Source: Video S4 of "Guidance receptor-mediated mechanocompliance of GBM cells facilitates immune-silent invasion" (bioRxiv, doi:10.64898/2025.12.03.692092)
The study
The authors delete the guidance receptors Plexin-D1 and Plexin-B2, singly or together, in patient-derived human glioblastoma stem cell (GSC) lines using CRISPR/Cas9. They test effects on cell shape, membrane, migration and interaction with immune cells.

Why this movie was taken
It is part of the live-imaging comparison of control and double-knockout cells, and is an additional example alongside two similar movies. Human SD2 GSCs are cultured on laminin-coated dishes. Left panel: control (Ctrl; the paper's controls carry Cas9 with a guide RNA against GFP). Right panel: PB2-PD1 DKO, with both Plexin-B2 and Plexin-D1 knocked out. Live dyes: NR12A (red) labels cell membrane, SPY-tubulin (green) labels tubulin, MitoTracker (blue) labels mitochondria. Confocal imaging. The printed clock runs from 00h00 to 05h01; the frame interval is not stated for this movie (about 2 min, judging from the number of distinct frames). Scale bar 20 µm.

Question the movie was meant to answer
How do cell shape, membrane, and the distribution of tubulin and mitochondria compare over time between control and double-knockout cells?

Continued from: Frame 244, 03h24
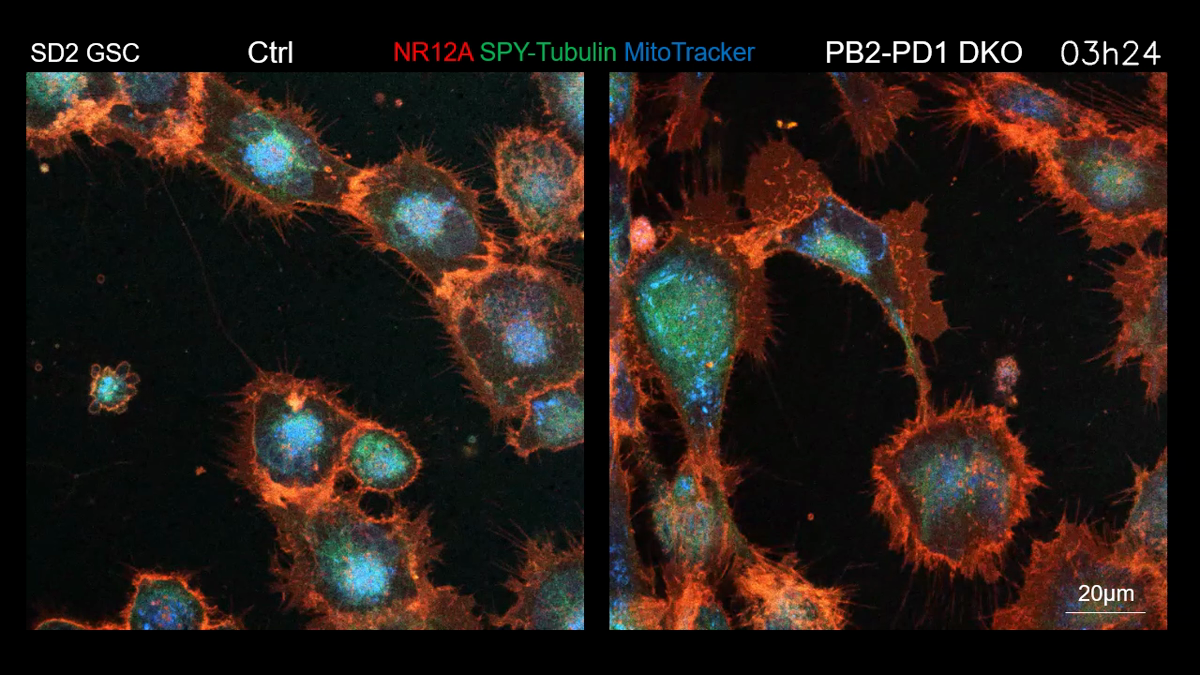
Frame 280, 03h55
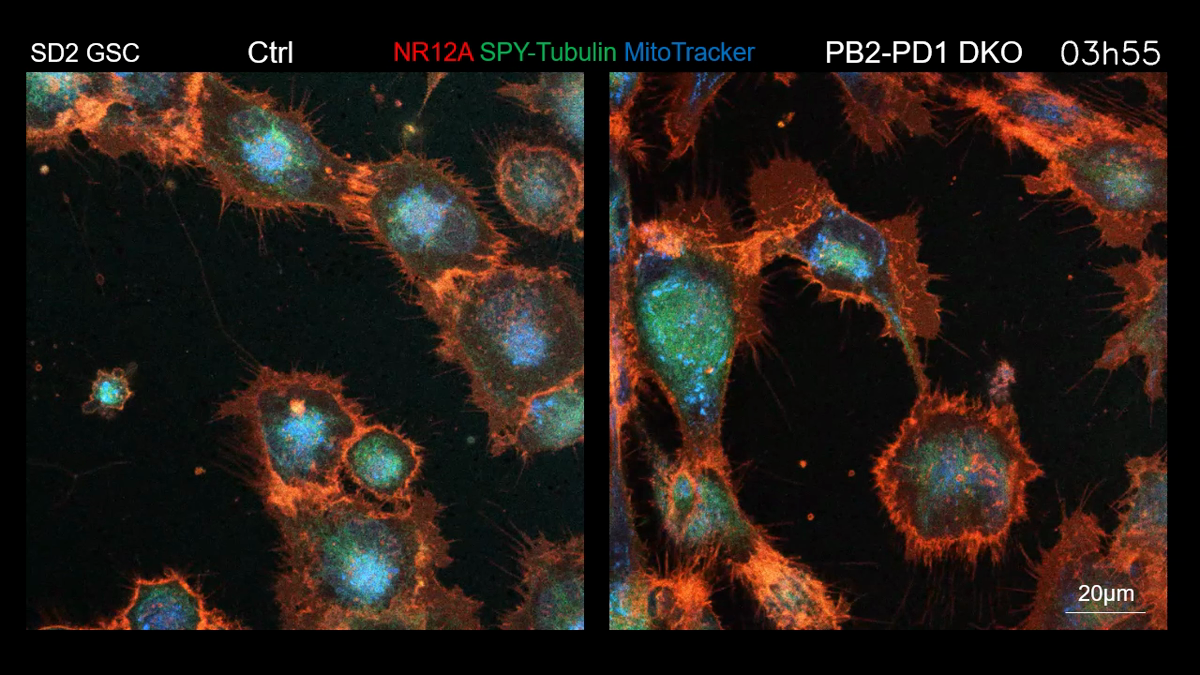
The arched knockout cell opens a new protrusive front on its previously smooth, concave flank. A small NR12A-rich ruffle appears there by about 03h34 and extends along the edge as a spiky fringe by 03h55, probably through local actin polymerisation. The opposite lamella and the process's contact persist, so protrusion on one side doesn't require releasing the others. The last mitochondria withdrawing from the process reach its base at about 03h35, leaving the lower shaft attached but nearly free of them. The receiving cell's rear keeps withdrawing toward that contact. The dense body beside the teardrop-shaped cell spreads over that cell's blunt end from about 03h28, and a dark zone edged with mitochondria forms beneath it; this could be engulfment, fusion or simple overlap. Below that cell, the rounded mitochondria-containing domain, present since the start and sharply rimmed for much of the time, regains a clear NR12A rim.

Among controls, the large polygonal cell re-extends its lower lamella until it meets the small cell's corner, which still ruffles, so here advance on one side doesn't require retreat on the other. The gap below the oval cell widens, then largely closes by 03h55. Above the large cell, a neighbour loses its tapered contact by about 03h40 and starts to round up. Chain cells keep their mitochondria central.

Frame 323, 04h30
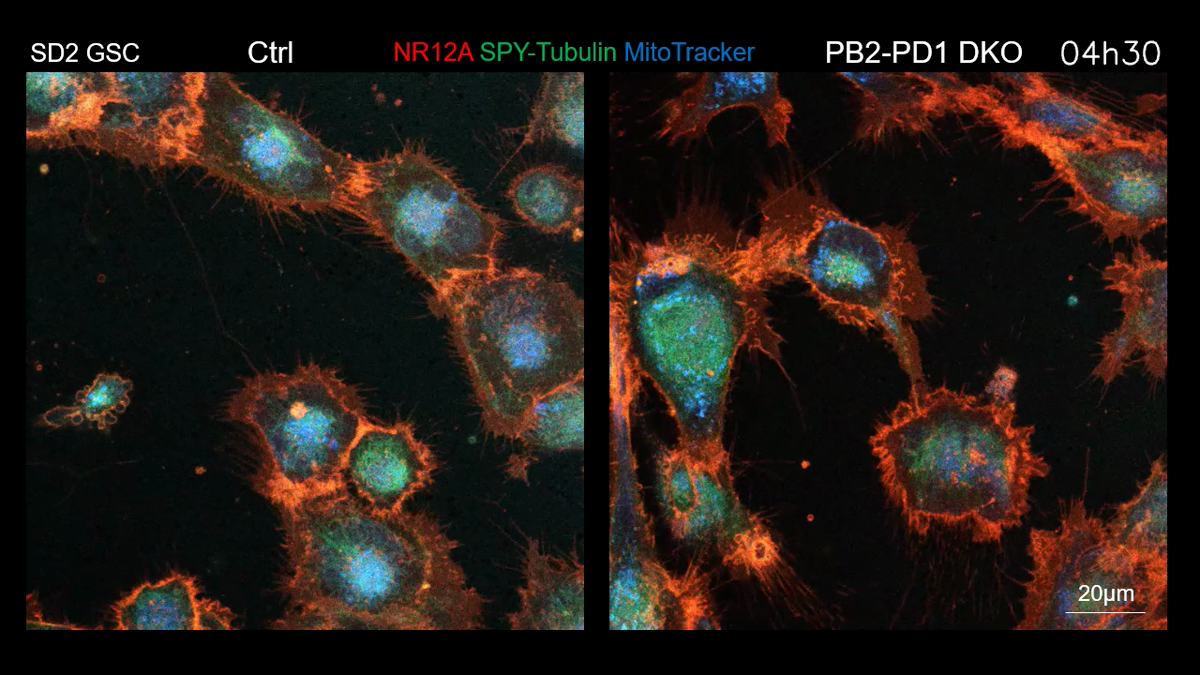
The knockout cells now retract as well as anchor. Below the teardrop-shaped cell, a broad NR12A-rich extension with tubulin and mitochondrial signal inside draws in from about 04h10 and collapses by 04h30 into a small, ring-like knot with long retraction fibres trailing over the vacated laminin. Release on this scale weakens my general "poor rear release" idea: some attachments let go while others hold.

The arched cell widens the ruffled fringe on its concave flank while its upper lamella shrinks steadily by about a third. Fibres and folded membrane remain there as its body rounds, probably because cortical contraction pulls the edge in. Its process stays attached. The receiving cell pulls its rear in by several more micrometres, leaving a dense carpet of retraction fibres, so it releases laminin too; its fringe regains angular lobes after about 04h20.

Among controls, the small cell at the shared border now withdraws its ruffled corner as the large cell's lamella takes its place. It leaves a patch of ruffling membrane on the laminin from about 04h03, so residual membrane isn't peculiar to knockouts. The cell that lost contact above the large cell rounds and shrinks, leaving fibres. The rounded oval cell regrows spikes and corners, and the isolated cell extends long membrane loops, so its membrane is still active. Chain cells keep central mitochondria.

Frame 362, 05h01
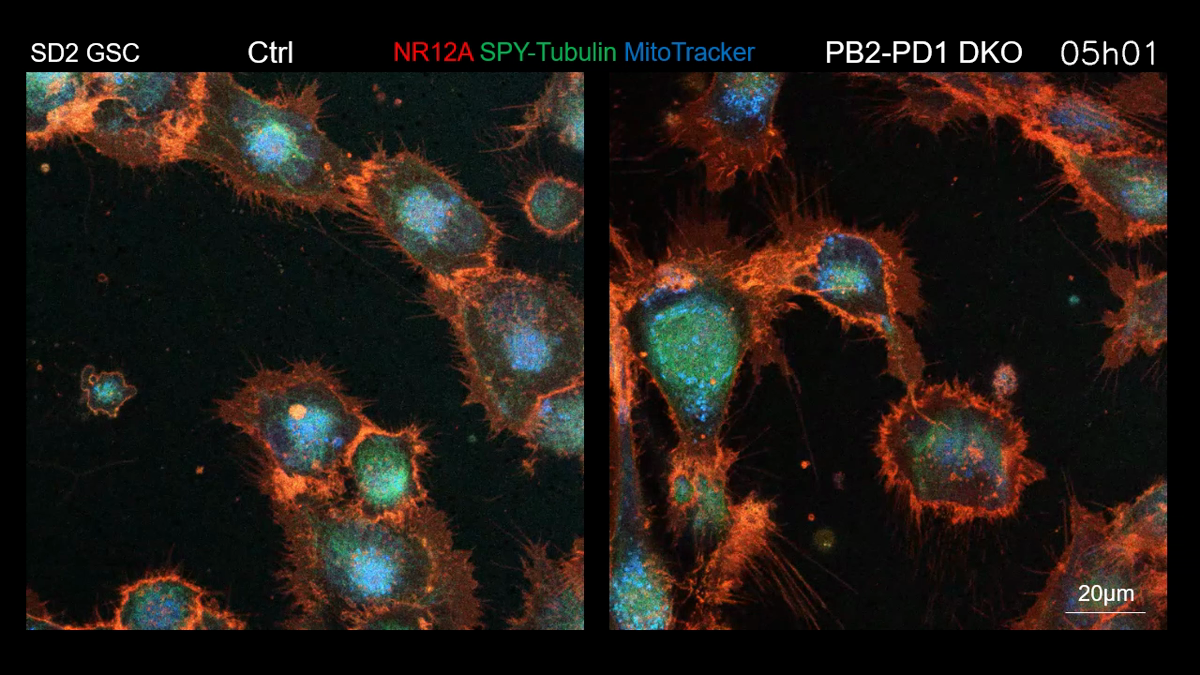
The knockout cells rebuild protrusions where they had just retracted. The cell at the top edge has a concave front between two arms; it loses one arm by about 04h41, and from 04h46 the other broadens into a ridged lamella, probably by actin polymerisation on fresh adhesions. The collapsed knot below the teardrop-shaped cell joins a star-shaped, ruffled lamella that swings up from the cell beneath by about 04h45, and a broad ruffled sheet then fills the space between them beside the remaining retraction fibres. Re-spreading of the knot and advance of its neighbour could both contribute. The spur on the teardrop-shaped cell's flank withdraws meanwhile.

The arched cell tapers toward its process, which remains attached to the end. The receiving cell keeps shifting toward it over its trail of fibres, and the two cell bodies have closed from about 68 to 53 µm apart since 03h02. The arched cell's mitochondria cluster beside its tubulin-rich centre, so dispersal isn't universal among knockouts.

Control chain cells keep their shape and central mitochondria, though a gap widens at the chain's upper-left contact. The isolated cell withdraws its long loops and shrinks, and the rounded cell above the large polygonal cell contracts further. Across five hours, both genotypes protrude and contract, but stretched, lamella-rich forms are more evident in these knockout cells.

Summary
Glioblastoma cells change shape by balancing actin-driven protrusion, laminin adhesion and actomyosin contraction. Microtubules probably brace the cells and position their mitochondria; the underlying forces weren't measured.

Control chain cells stay mostly compact, with central mitochondria. Their edges still remodel: one small cell re-spreads from 01h47 to 02h12, and another rounds by 01h06, then trades border with its large neighbour from about 03h04 to 04h20. A third loses contact by about 03h40 and rounds. An isolated cell rounds up by 00h20, shrinks to about a quarter of its area by 01h06, and keeps blebbing to the end without further clear decline.

One knockout cell keeps a long process attached to its neighbour throughout. The process carries tubulin and, at first, mitochondria along its length. It thins by 01h06 and grows a side lamella around 01h57–02h12. Its farthest mitochondria withdraw from about 01h36 to 03h35, and it is clearly shorter by 05h01. The receiving cell alternates between lobed and fringed outlines, and from about 03h02 retracts its rear over a trail of fibres. Another extension collapses by 04h30. Knockout cells can therefore both hold and release attachments, so a general failure of rear release is unlikely.

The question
Partly answered. Most attached control cells keep compact, polygonal outlines, with tubulin and a dense mitochondrial cluster near the centre (00h00, 02h12, 05h01). Several knockout cells are stretched, with ridged lamellae and tubulin and mitochondria running along a narrow process (00h00, 01h06). The large knockout cell's mitochondria stay scattered as a mix of dots and threads, many in its tail, with no clear shift to fragmentation. The difference isn't absolute: an oval control cell has scattered mitochondria, the arched knockout cell gathers its own beside its tubulin, and both genotypes protrude, round, fold membrane and leave membrane behind. With one field each, unequal crowding and no rescue, this movie illustrates a difference but can't establish its frequency or cause.

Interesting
1. Mitochondria leave the process before its membrane lets go. The last group moves back about 25 µm at roughly 0.2 µm per minute and doesn't enter the neighbour. The withdrawal is clear; whether slow transport or retreat of the inner core drives it is not. Faster imaging of mitochondria and microtubule plus ends, with motor inhibition, would test this.

2. The linked knockout cells draw closer, from about 68 to 53 µm between bodies after 03h02. The process may tow its partner, or the partner may crawl as its rear retracts. Laser-cutting the shaft during traction-force imaging would separate these.

3. Knockout lamellae carry short NR12A-rich ridges from the first hour onward. These may be folds storing slack membrane under altered tension, or tubular invaginations. I'm confident of the ridges but not their nature; controls also fold membrane. Electron microscopy, membrane-tension measurement and ratiometric NR12A imaging, which reports lipid order, could test this.

4. A curved, mitochondria-rich knockout piece behaves like a shed fragment. It contracts, leaves fibres, is touched by a strand from the neighbouring cell by about 00h56, and loses most of its mitochondrial signal by about 03h00. A companion movie of the same knockout shows a similar isolated fragment. Its origin before recording is unknown. Separately, a dense body spreads over the teardrop-shaped cell from about 03h28, a neighbour holds a rimmed, mitochondria-containing domain throughout, and a small control cell condenses a membrane patch, first seen around 02h10, into a round body. Any could be uptake or overlap; I have low confidence in uptake. Z-stacks, longer recordings and lysosome markers would test it.

